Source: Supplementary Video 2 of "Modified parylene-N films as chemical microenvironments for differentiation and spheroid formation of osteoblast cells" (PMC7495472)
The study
The authors grow MG-63 cells, a human osteoblast-like line, on surfaces that differ in how hydrophilic they are (parylene N film, UV-treated parylene N film, bare polystyrene and a conventional cell culture plate), and compare cell shape, arrangement, growth and gene expression between them.

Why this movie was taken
It is one of three live recordings comparing surfaces; this one is the conventional cell culture plate, with no parylene coating. The surface is identified from the order in which the text cites the videos, as no label is printed in the frames. Single panel, greyscale transmitted-light images of living cells; no fluorescent marker is described for this movie. The text says filming began 24 h after seeding and lasted 18 h; with 36 frames this would be roughly 30 min per frame, but the interval is not stated. No clock or scale bar is visible. The blue strip at the left edge is not explained.

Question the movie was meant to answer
How do the shape, attachment and arrangement of the cells on this surface behave over the recording?

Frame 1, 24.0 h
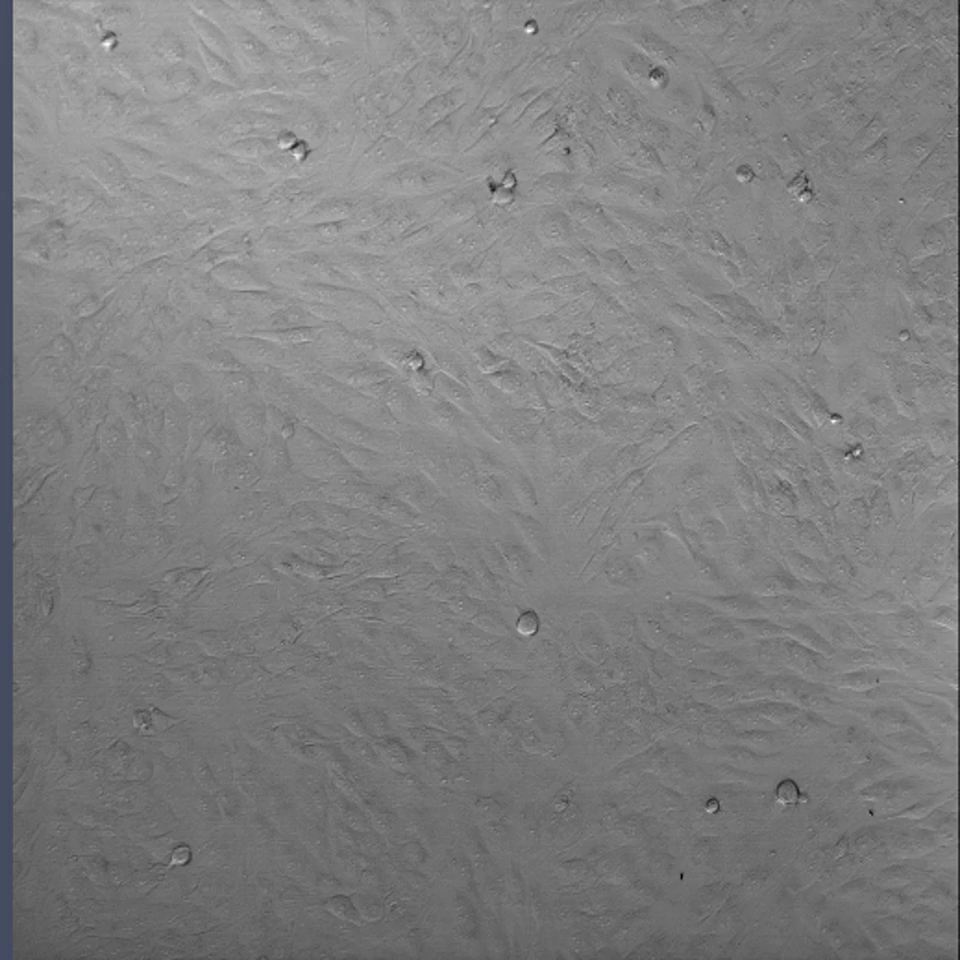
MG-63 cells, an osteosarcoma line with osteoblast-like traits, live by gripping their substrate. On hydrophilic culture plastic, serum proteins such as fibronectin and vitronectin are known to adsorb in a form that integrins can bind; the integrins cluster into focal adhesions, actin stress fibres pull against them, and the cell flattens, elongates and crawls. Before dividing, a cell loosens these contacts and rounds up, then its daughters spread again. The experiment asks how surface wettability alters this balance between cell–substrate and cell–cell attachment, and this uncoated plate serves as the conventional reference.

By 24 h after seeding, the cells have already attached and spread into a nearly continuous layer, so flat that many of their margins barely deflect light. Many are spindle-shaped and lie parallel to their neighbours in local streams, but the streams run in different directions in different parts of the field. Crowding and contact guidance between neighbours probably produce this order, since a plain plate should offer no direction of its own. A scattered minority are round and refractile: the smooth single ones could be mitotic or poorly attached, while the small, lumpy clusters could be cells blebbing as they finish division, dying cells or loose remains. One frame cannot separate these fates.

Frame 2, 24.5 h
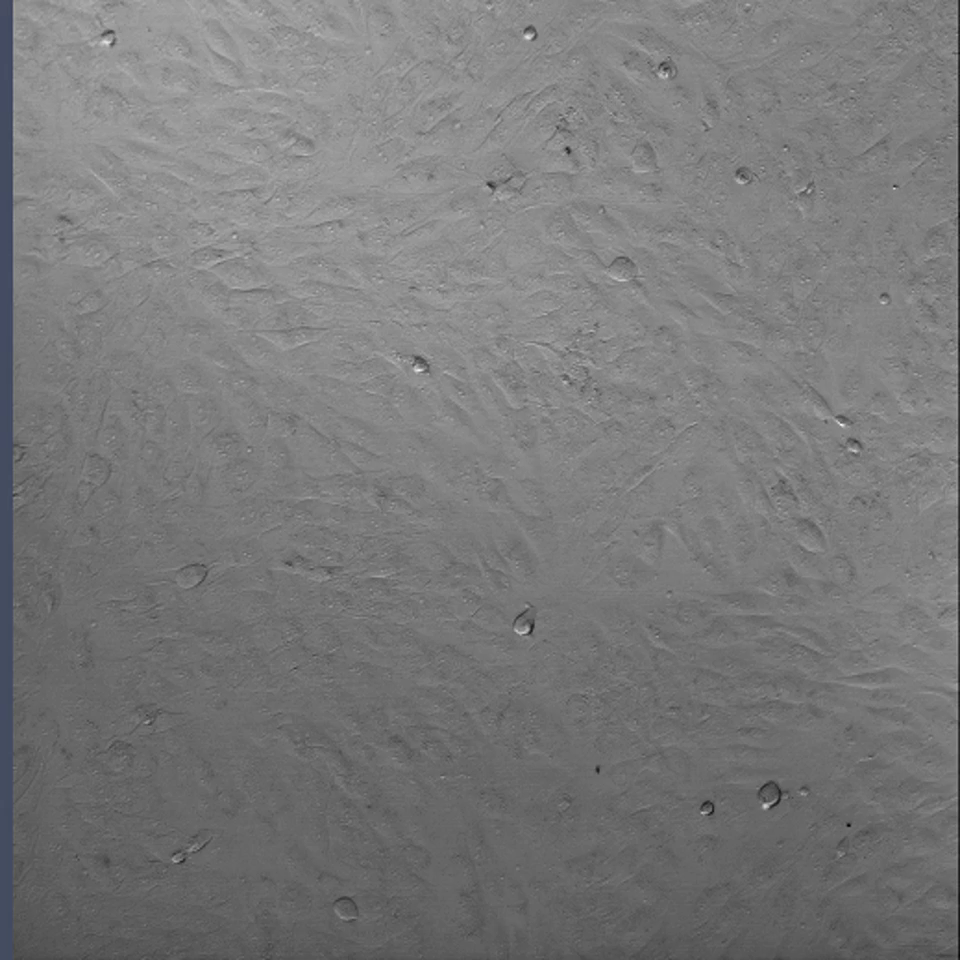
The layer is turning over its adhesions cell by cell: some cells are pulling up from the plate while others settle back, and the surrounding streams keep their directions. Several cells that were flat or spindle-shaped have become smooth, thicker and rounder within about one frame interval. Some keep thin tethers to the layer, as one does in the upper right and another at mid-left. This fits mitotic entry, in which focal adhesions are known to disassemble (PMC9106588) while cortical actomyosin and osmotic pressure round the cell, but no chromosomes are resolved.

In the opposite direction, a touching round pair in the upper left has lost its refractility, probably as new daughters respreading. A round cell near the lower left is now two small adjoining bodies, possibly a division. Two lumpy clusters in the upper half have also largely flattened, so these were more likely blebbing cells respreading than dying ones, though loose debris could also have drifted off. Other round cells persist, their fate unresolved.

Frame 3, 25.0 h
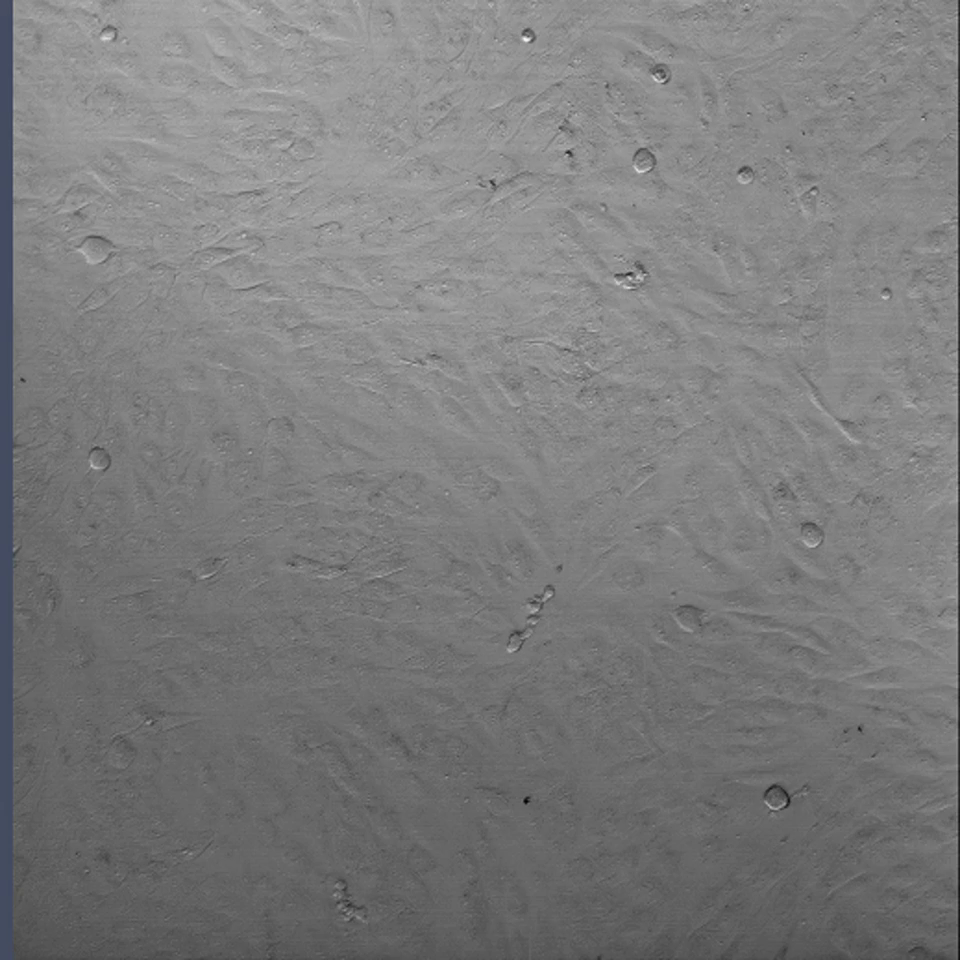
The layer keeps cycling cells through rounding and respreading, and the order of shapes now points more strongly to division. Three cells that were smooth and round, in the upper right, centre and lower left, are now lumpy, and the central one is a chain of several bodies. Cortical blebbing is known in anaphase and cytokinesis, when actomyosin contracts unevenly around separating daughters. Apoptosis also blebs, so the test is whether these cells flatten, as the lumpy cell in the upper middle just has.

The small round pairs at right and lower left have also lost their refractility, and an elongated cell now lies where the right-hand pair was, as expected if daughters rebuild adhesions within about a frame. Meanwhile partly rounded cells have become spheres, and new ones are lifting at far left and right of centre. Small round cells along the top barely change, so they are less likely mitotic and may be poorly attached or dead. The surrounding streams hold their directions.

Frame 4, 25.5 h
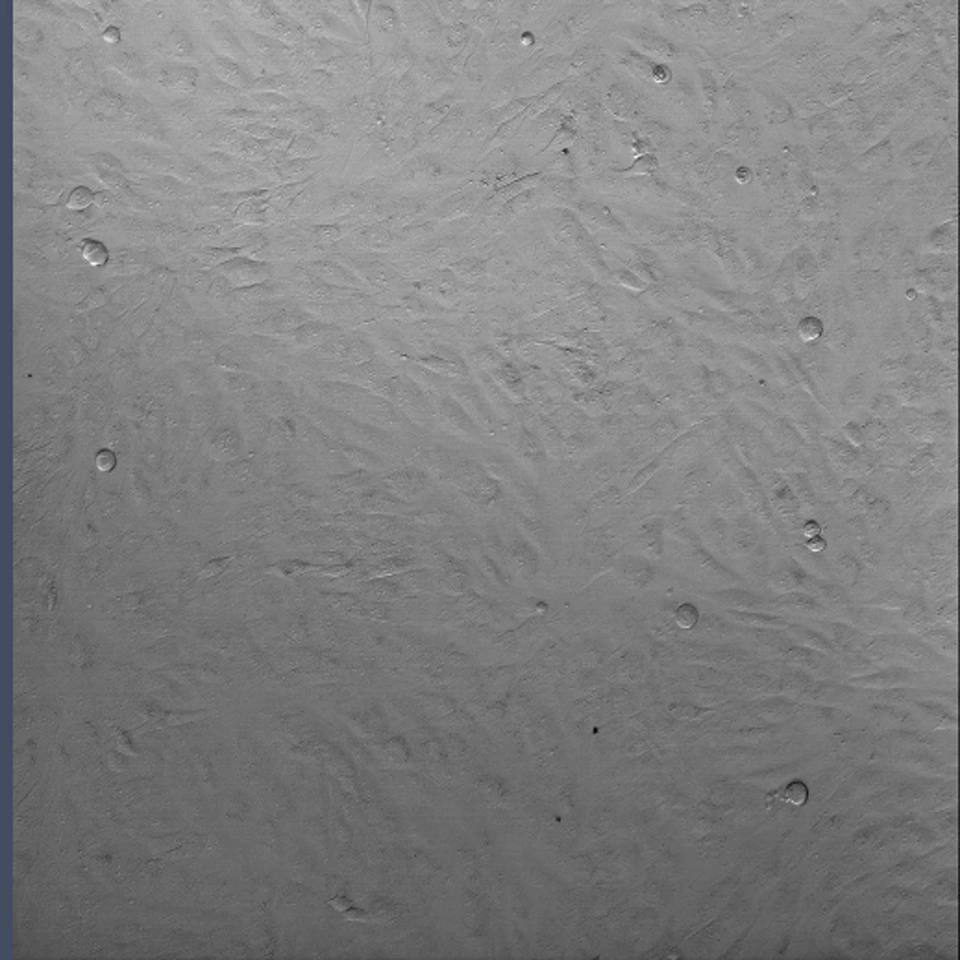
The test set by the last note has come out in favour of division: the three lumpy cells have largely flattened. Low-relief, elongated cells lie at the upper-right and lower-left sites, as expected if daughters rebuild adhesions soon after cytokinesis. The central chain is less certain, leaving one small round body beside a faint process, so some of it may have been detached fragments.

The clearest division is at right, where a smooth sphere has become two touching, nearly equal bodies, presumably pinched apart by an actomyosin ring. Near the top, another sphere has become irregular with thin extensions, as if already respreading. The cell right of centre has finished rounding, and two more have rounded at upper left and right, the former still tethered.

The lower-right sphere stays round while its lumpy attachment now lies on the opposite side, suggesting a loosely held, possibly dying cell. The small round cells near the top still do not spread, while neighbouring streams keep their directions.

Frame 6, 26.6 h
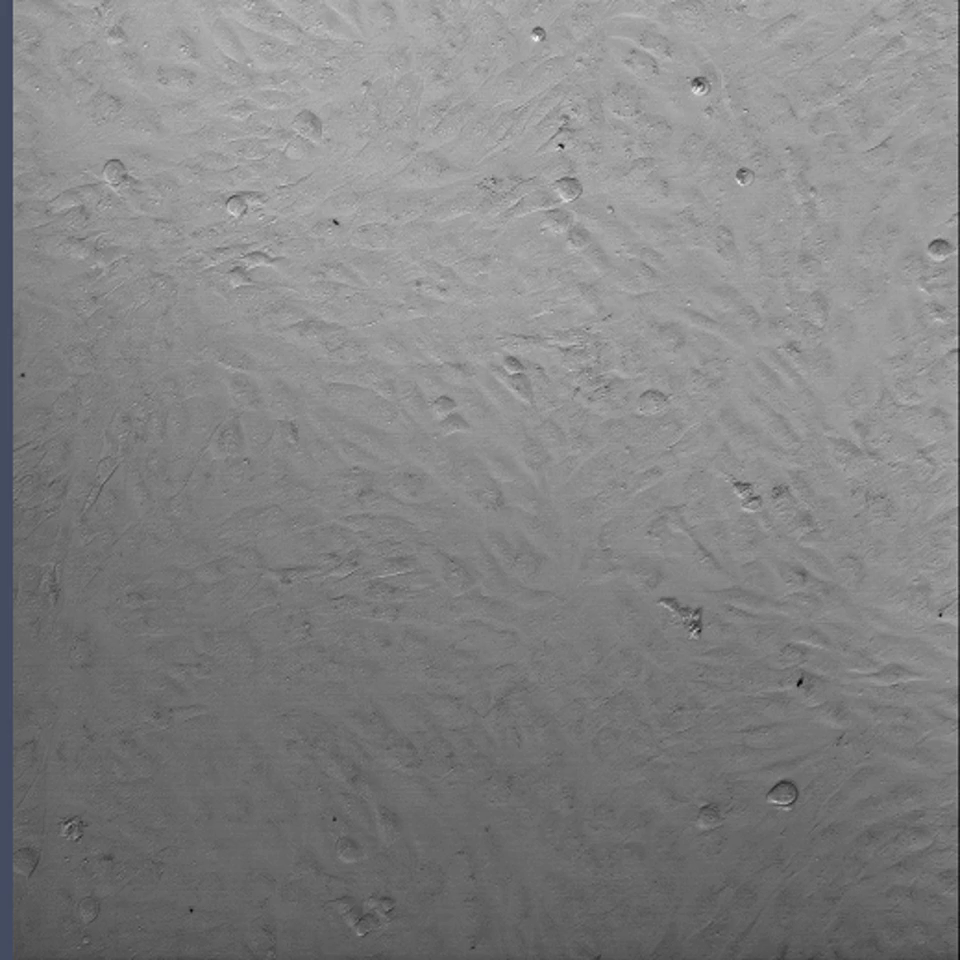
The layer repeats the mitotic sequence, and the steps now look ordered in single cells: smooth sphere, brief blebbing, then flattening. By 26.1 h the two upper-left spheres had become lumpy with extensions, and by 26.6 h both were mostly flat, with a new cell rounding beside them. The mid-left sphere passed through a lumpy elongated body to a slender process along its neighbours, which probably guide the respreading. The right-hand pair flattened within a frame. The sphere right of centre stayed round until 26.1 h and is only now a ragged, blebbing mass, so rounding can outlast the collapse.

Two low domes near the middle have each become adjoining bodies, possibly divisions with incomplete rounding. Other cells are lifting, including one at the right edge that is now a sphere.

The lower-right cell is still thick, now egg-shaped and with little of its lumpy attachment left; slow mitosis or death both remain possible. The small round cells near the top are not all alike. One has shifted without spreading, supporting weak attachment, but the one at the far upper left has lost its refractility since 25.5 h and now lies low, so it is probably spreading late.

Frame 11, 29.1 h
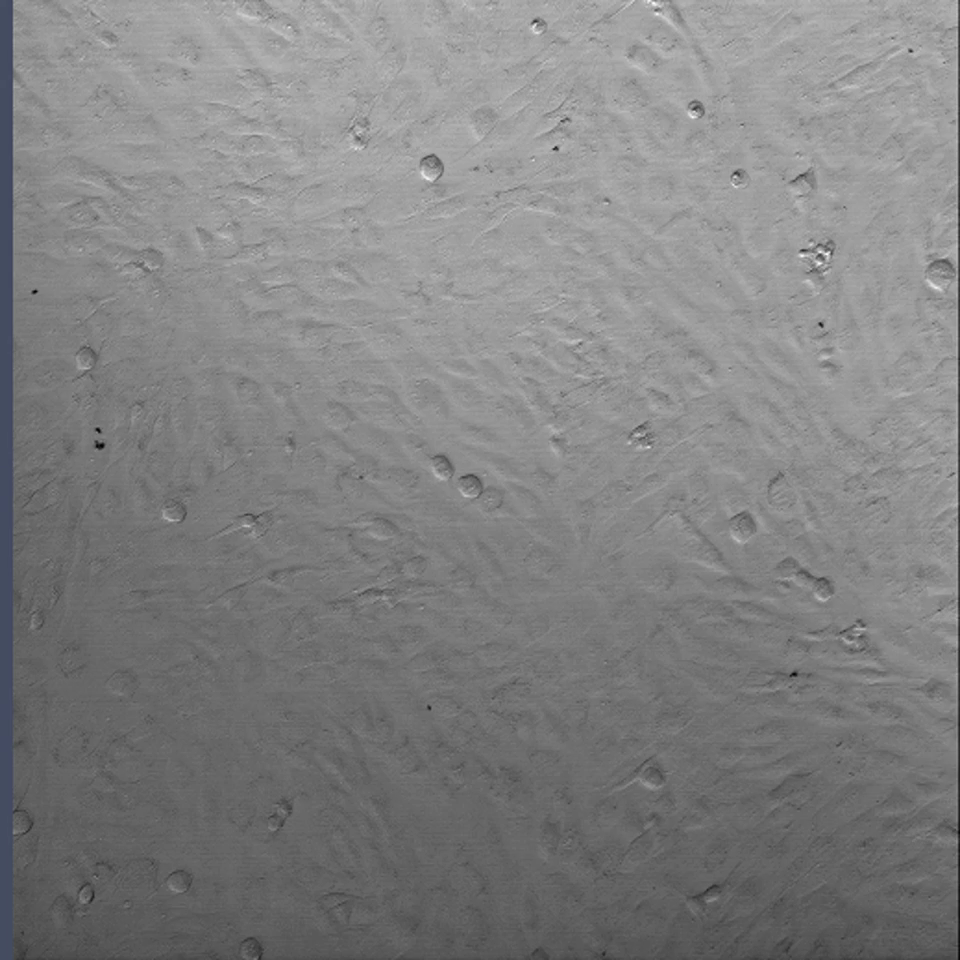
The layer keeps sending cells through rounding and division, and several complete the sequence within this interval. Beside the dome right of centre, a neighbouring cell lifts at 27.1 h, is a sphere at 27.6 h, becomes lumpy by 28.1 h and is flat by 28.6 h. The dome itself has already become two bodies at 27.1 h and flattened. The right-edge sphere is two-lobed at 27.1 h and low by 27.6 h, probably because cytokinesis is followed quickly by renewed integrin adhesion. At upper right, a flat cell rounds up by 28.6 h and is now vigorously blebbing, while the sphere below it is now two faint, low bodies.

The lower-right cell rounds fully at 27.1 h, has lumps beside it at 27.6 h, is two touching, unequal bodies at 28.1 h and lies low and elongated by 28.6 h. This favours a slow mitosis, with more than three hours spent raised, over death. Fresh spheres keep appearing, including adjoining ones near the centre. The far upper-left small cell now lies low and elongated, so it has spread, while three small round cells near the top still do not. The streams keep their directions, so division does not visibly disrupt the layer's alignment.

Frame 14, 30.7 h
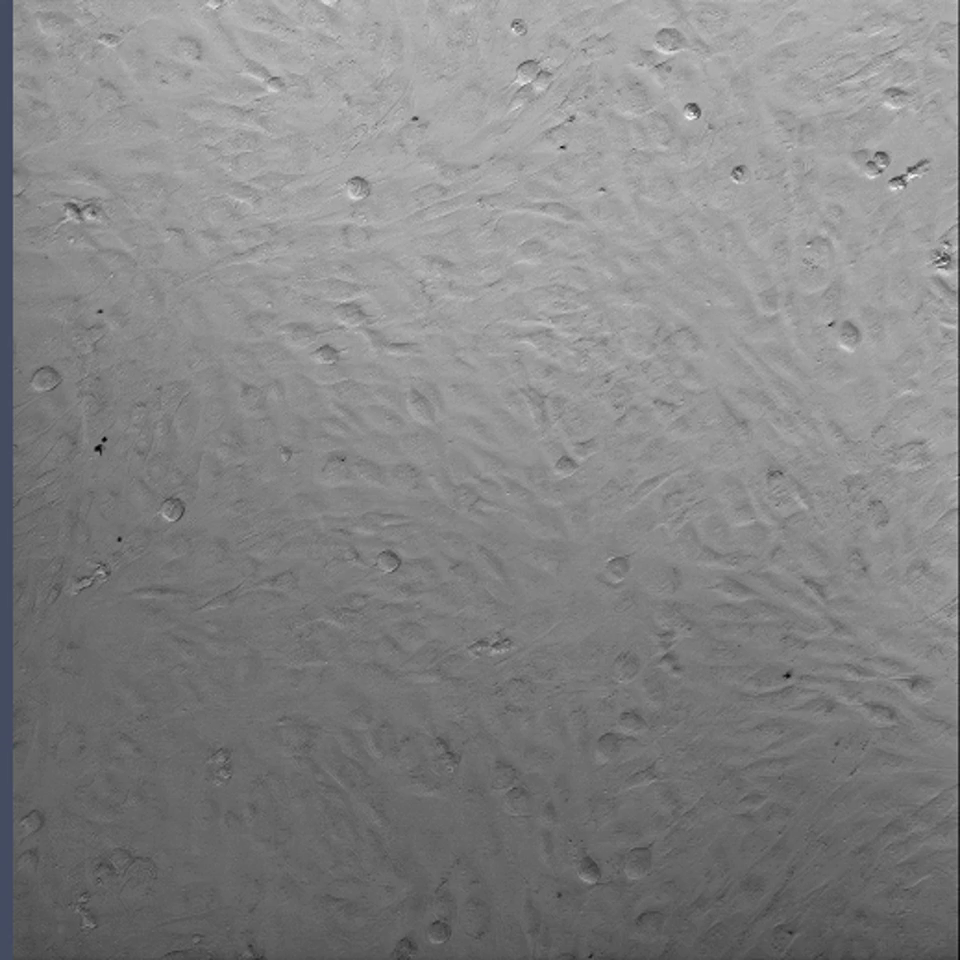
The layer keeps dividing asynchronously, and its violent phase is short: blebbing often occupies just one recorded frame, presumably while cortical contraction briefly outruns membrane-cortex attachment before adhesions return. The upper-middle sphere is lumpy at 29.7 h and flat by 30.2 h. One of the central adjoining spheres follows the same course, and the blebbing cell at upper right has largely collapsed by 29.7 h. A dome near the top is two touching bodies at 29.7 h, a likely cytokinesis. At far upper right, two tapered, thickened cells at 30.2 h give way to a cluster of round bodies and a blebbing chain, so some cells probably divide without a long spherical stage, although a sphere could fall between frames.

The right-edge sphere breaks into an arc of blebs at 30.2 h and is still lumpy at 30.7 h, so death remains possible. One mid-left sphere stays round throughout, perhaps in slow or arrested mitosis. The small round cells near the top still do not spread, and the streams hold.

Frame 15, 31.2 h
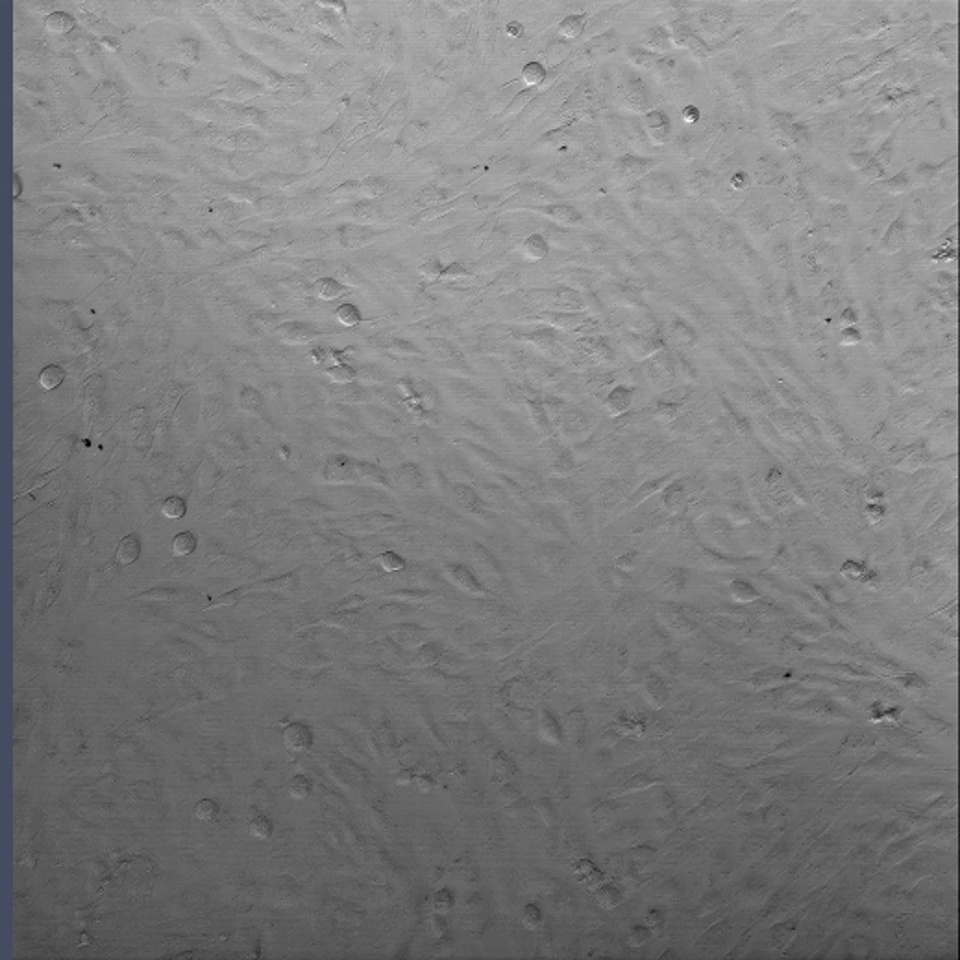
The layer is still dividing cell by cell, and recovery is as fast as before. At far upper right, the cluster and blebbing chain have collapsed into low cells within one frame, which supports division over death there. The lumpy bodies at left and below centre have flattened too. Below the upper-right group, a dome has become two stacked, nearly equal bodies, presumably cytokinesis, and a second low dome further down has probably done the same.

The right-edge cell does the opposite: it is granular and fragmented for a third recorded frame, longer than most blebbing phases here, so apoptosis is now more likely. The upper-left sphere has gone from round to a low, elongated relief with two shallow swellings at the same site. It most simply divided and began respreading between frames, so the whole of cytokinesis and early readhesion can fit inside about half an hour.

New cells have rounded, notably two beside the persistent mid-left sphere and several at lower left. This closeness could be chance or shared cycle timing between sisters. The streams keep their directions.

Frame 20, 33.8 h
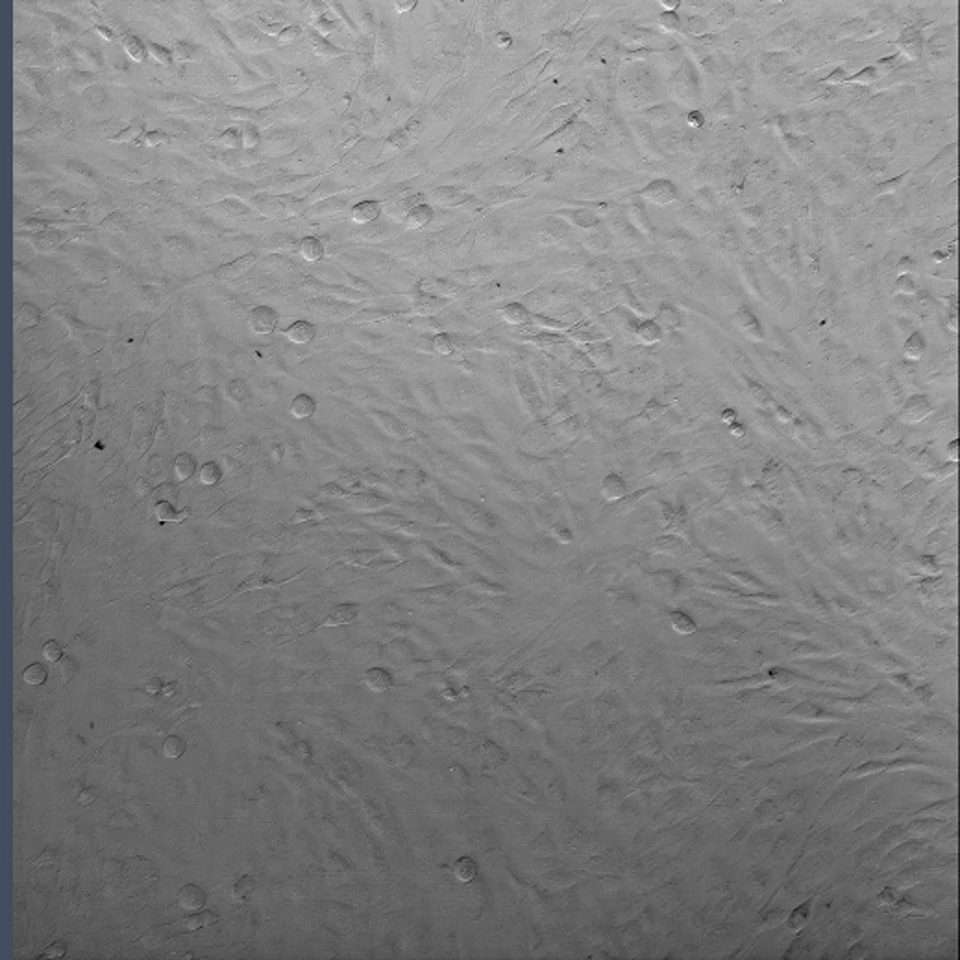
The layer keeps dividing, and neighbouring cells sometimes do so in step. At right, two spheres that appeared at 31.7 h were blebbing or low by 32.2 h. Two more beside the same spot were round at 32.7 h, a chain of four small bodies at 33.3 h and mostly flat by 33.8 h, most simply two near-simultaneous cytokineses. Several new round cells also lie in pairs; they could be sisters with similar cycle timing, but their ancestry is not visible. Raised cells are now far more numerous than at 30 h, so more of the layer is in or near mitosis at once.

The persistent mid-left sphere stayed round until 33.3 h, more than four hours after it rounded, while its two neighbours flattened by 32.2 h. It is now a bent dome with a short process at its base. Readhering, budding off cytoplasm and a late attempt at division all fit this one frame.

The right-edge fragments have dwindled without respreading, strengthening apoptosis. One small round cell near the top has crumbled into faint granules, probably also death, while others remain compact. The streams still hold.

